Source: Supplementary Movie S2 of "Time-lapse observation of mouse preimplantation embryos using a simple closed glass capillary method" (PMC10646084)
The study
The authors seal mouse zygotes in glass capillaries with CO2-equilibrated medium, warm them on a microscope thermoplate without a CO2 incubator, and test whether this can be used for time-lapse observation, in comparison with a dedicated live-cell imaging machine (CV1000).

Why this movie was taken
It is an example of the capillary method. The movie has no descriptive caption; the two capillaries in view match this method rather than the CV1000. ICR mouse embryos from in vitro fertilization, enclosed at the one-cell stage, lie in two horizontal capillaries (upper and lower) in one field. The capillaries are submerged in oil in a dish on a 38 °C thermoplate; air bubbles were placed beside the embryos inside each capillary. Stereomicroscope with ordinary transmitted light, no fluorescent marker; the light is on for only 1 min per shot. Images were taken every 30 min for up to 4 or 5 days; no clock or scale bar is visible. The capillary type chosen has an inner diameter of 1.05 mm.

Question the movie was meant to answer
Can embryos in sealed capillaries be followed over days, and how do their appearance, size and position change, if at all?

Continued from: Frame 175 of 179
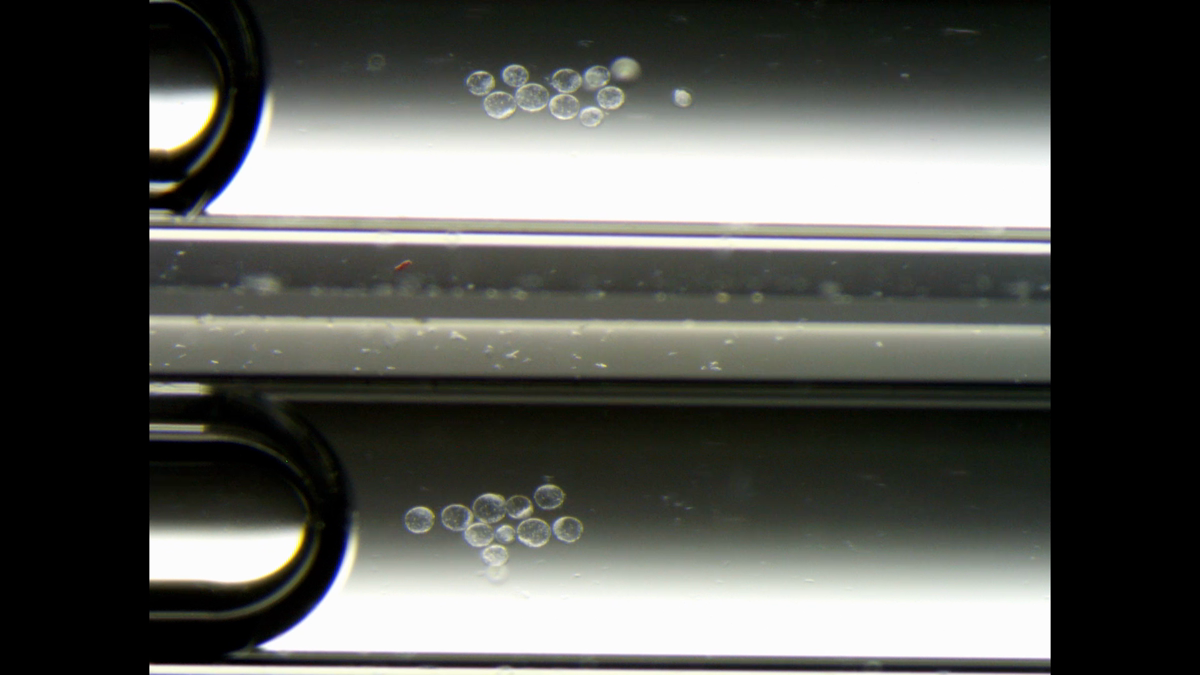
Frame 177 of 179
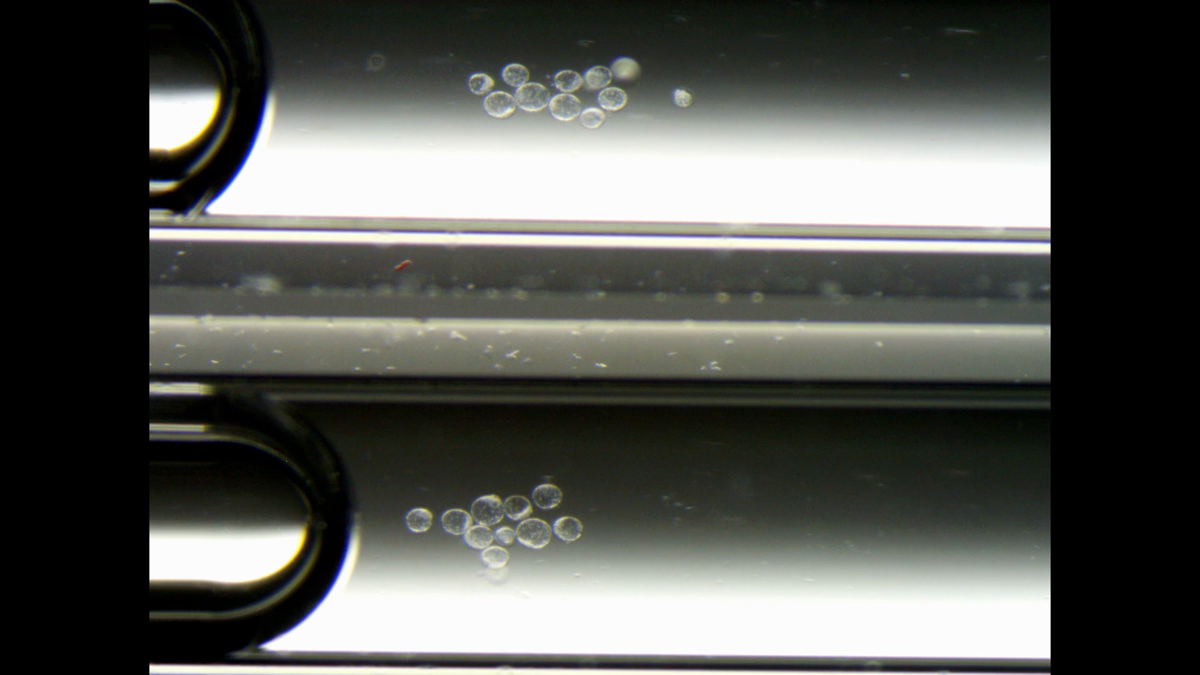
At least three blastocysts have probably lost cavity fluid this hour, not all at once. The leftmost upper embryo, which had filled only since about 80 hours, shrinks by about 87.5 hours and stays small at 88, with bright material gathered to one side of its interior. The lower embryo nearest the bubble holds its size through the first half hour, then becomes smaller in the second, when a blastocyst in the upper middle also shrinks by about a tenth in diameter. Loss within single intervals again fits brief trophectoderm leaks followed by recoil, and the mixed timing within and between capillaries favours independent epithelial events. A roll is less likely where overall diameter falls, and only refilling would show that they have resealed.

The large lower leaders and the two largest central upper blastocysts remain expanded, so the enclosed medium probably still supports ion pumping about 88 hours after recording began. The lone upper embryo remains small and irregular, and the small dense lower one still shows no expanded cavity, so neither is recovering visibly. No embryo has clearly hatched.

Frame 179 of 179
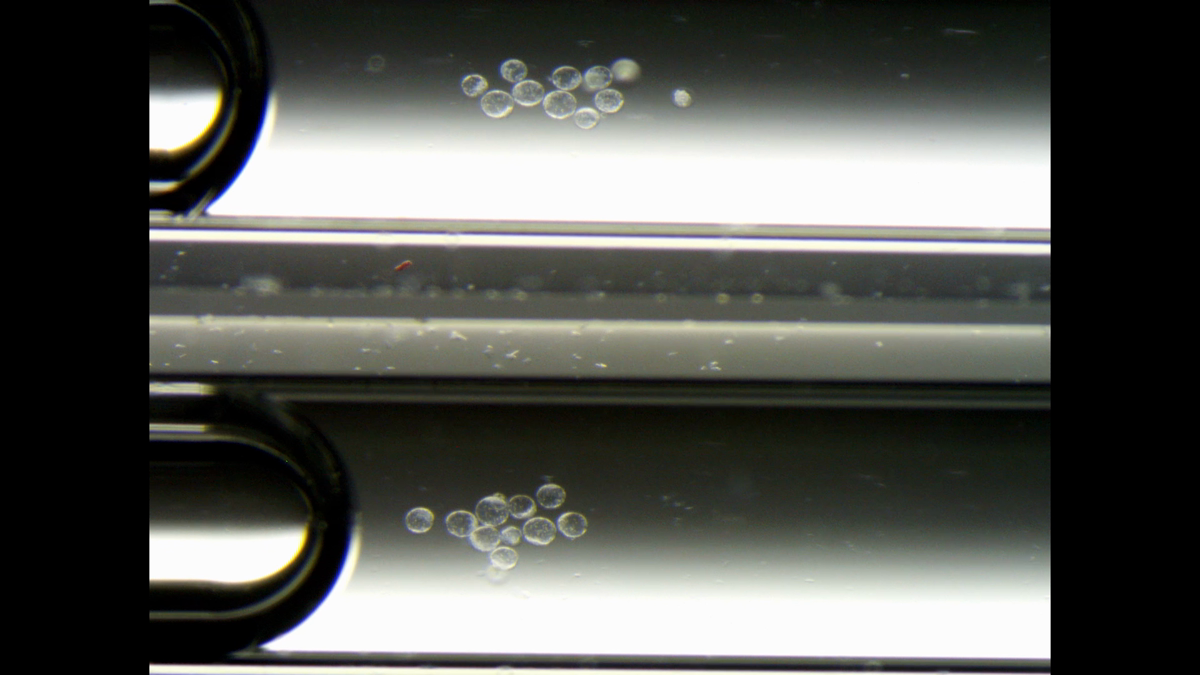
A central upper blastocyst has probably lost cavity fluid in the last half hour: it is still large and oval, pressed between its neighbours, at about 88.5 hours, then smaller and rounder at 89. The right-hand lower leader also becomes smaller, mainly in the first half hour. It has collapsed and refilled several times before, so this fits an epithelium that repeatedly fills, leaks and recoils, though a roll could contribute.

The embryo nearest the lower bubble looks slightly fuller, perhaps early refilling. The leftmost upper embryo has regained a little of its diameter, and its interior is clearer with less bright material on one side, which also suggests recovery, though rotation could contribute.

The left-hand lower leader now has a small bump at its upper edge. This could be trophectoderm starting to push through the zona, but adherent debris looks similar, so hatching is not established. The lone upper embryo and the small dense lower one do not recover. Overall, the sealed medium has carried most embryos from zygote to blastocyst over about 89 hours.

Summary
Each zygote divided the cytoplasm it already had, then built a sealed outer epithelium that pumped in fluid. First cleavage began at about 7 hours of recording and was over in most embryos by 8.5, with stragglers to about 12. After a long two-cell stage, the second cleavage ran from about 26.5 hours in the leaders to 39 in the last. Getting past this stage normally requires embryonic transcription, so genome activation probably worked. Blastomeres became smaller and more numerous, then outlines smoothed from roughly 47 hours as embryos compacted, with a wide stagger, brief bulging that probably marks further divisions, and overall size nearly constant.

Leaders began to cavitate at about 61.5 hours and were clear blastocysts by 66.5. In other mouse embryos, Na⁺/K⁺-ATPase and tight junctions of the trophectoderm drive this filling [PMC3162003]. Later embryos followed to about 87 hours. Most blastocysts shrank within single intervals at least once and many refilled. By 89 hours about 18 of the 20 clearly resolved embryos were blastocysts, one never expanded a cavity, and the lone upper one had collapsed without recovery. Three hazy or pale bodies never cleaved and may be dead eggs or droplets. Hatching was not established.

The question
The movie answers clearly that embryos in sealed capillaries can be followed for days. Individuals remain recognisable for 89 hours, from one cell (frame 1) through two cells (36) and morula or early cavitation (128) to expanded blastocysts (149, 179). Size holds through cleavage, then leaders widen to roughly 1.8 times the zygote's diameter. Position changes little despite bubble creep until about frame 120; late shifts in the lower group follow displacements of its capillary (148 to 149 and 154), and others fit swelling embryos pushing neighbours.

It answers only partly for developmental quality: cell counts, lineages and hatching are unresolved, overlap hides some embryos, and there is no CV1000 comparison here.

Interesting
Blastocysts collapse and refill independently and repeatedly. The right-hand lower leader shrank at about 67, 78, 84.5 and 88.5 hours, recovering over hours after each of the first three. This suggests repeated leaks under pressure; I am fairly sure of the cycles, less of the cause. Imaging every few minutes with a membrane reporter and a fluorescent tracer in the medium would show whether junctions open near dividing cells.

Developmental order partly persists. The three embryos first through the second cleavage, by 28 hours, were also the first to cavitate, near 62. The last in each capillary, at about 38 to 39 hours, cavitated only at about 81 or never. But one lower embryo that divided by 29 hours cavitated only near 79, so early timing is not the whole story. Confidence is low from so few embryos; tracking many, with timed fertilization and nuclear reporters, would test this.

The lone upper embryo formed a cavity, shrank at 68 hours, refilled, shrank again at 74.5 and lost its last clear pocket at 76, never to refill. So its epithelium could once reseal. It may later have failed to reseal, or its cells may have been dying; failure is likely, its cause unknown. Viability dye, ZO-1 staining and ion-pump inhibition in healthy siblings could separate these.

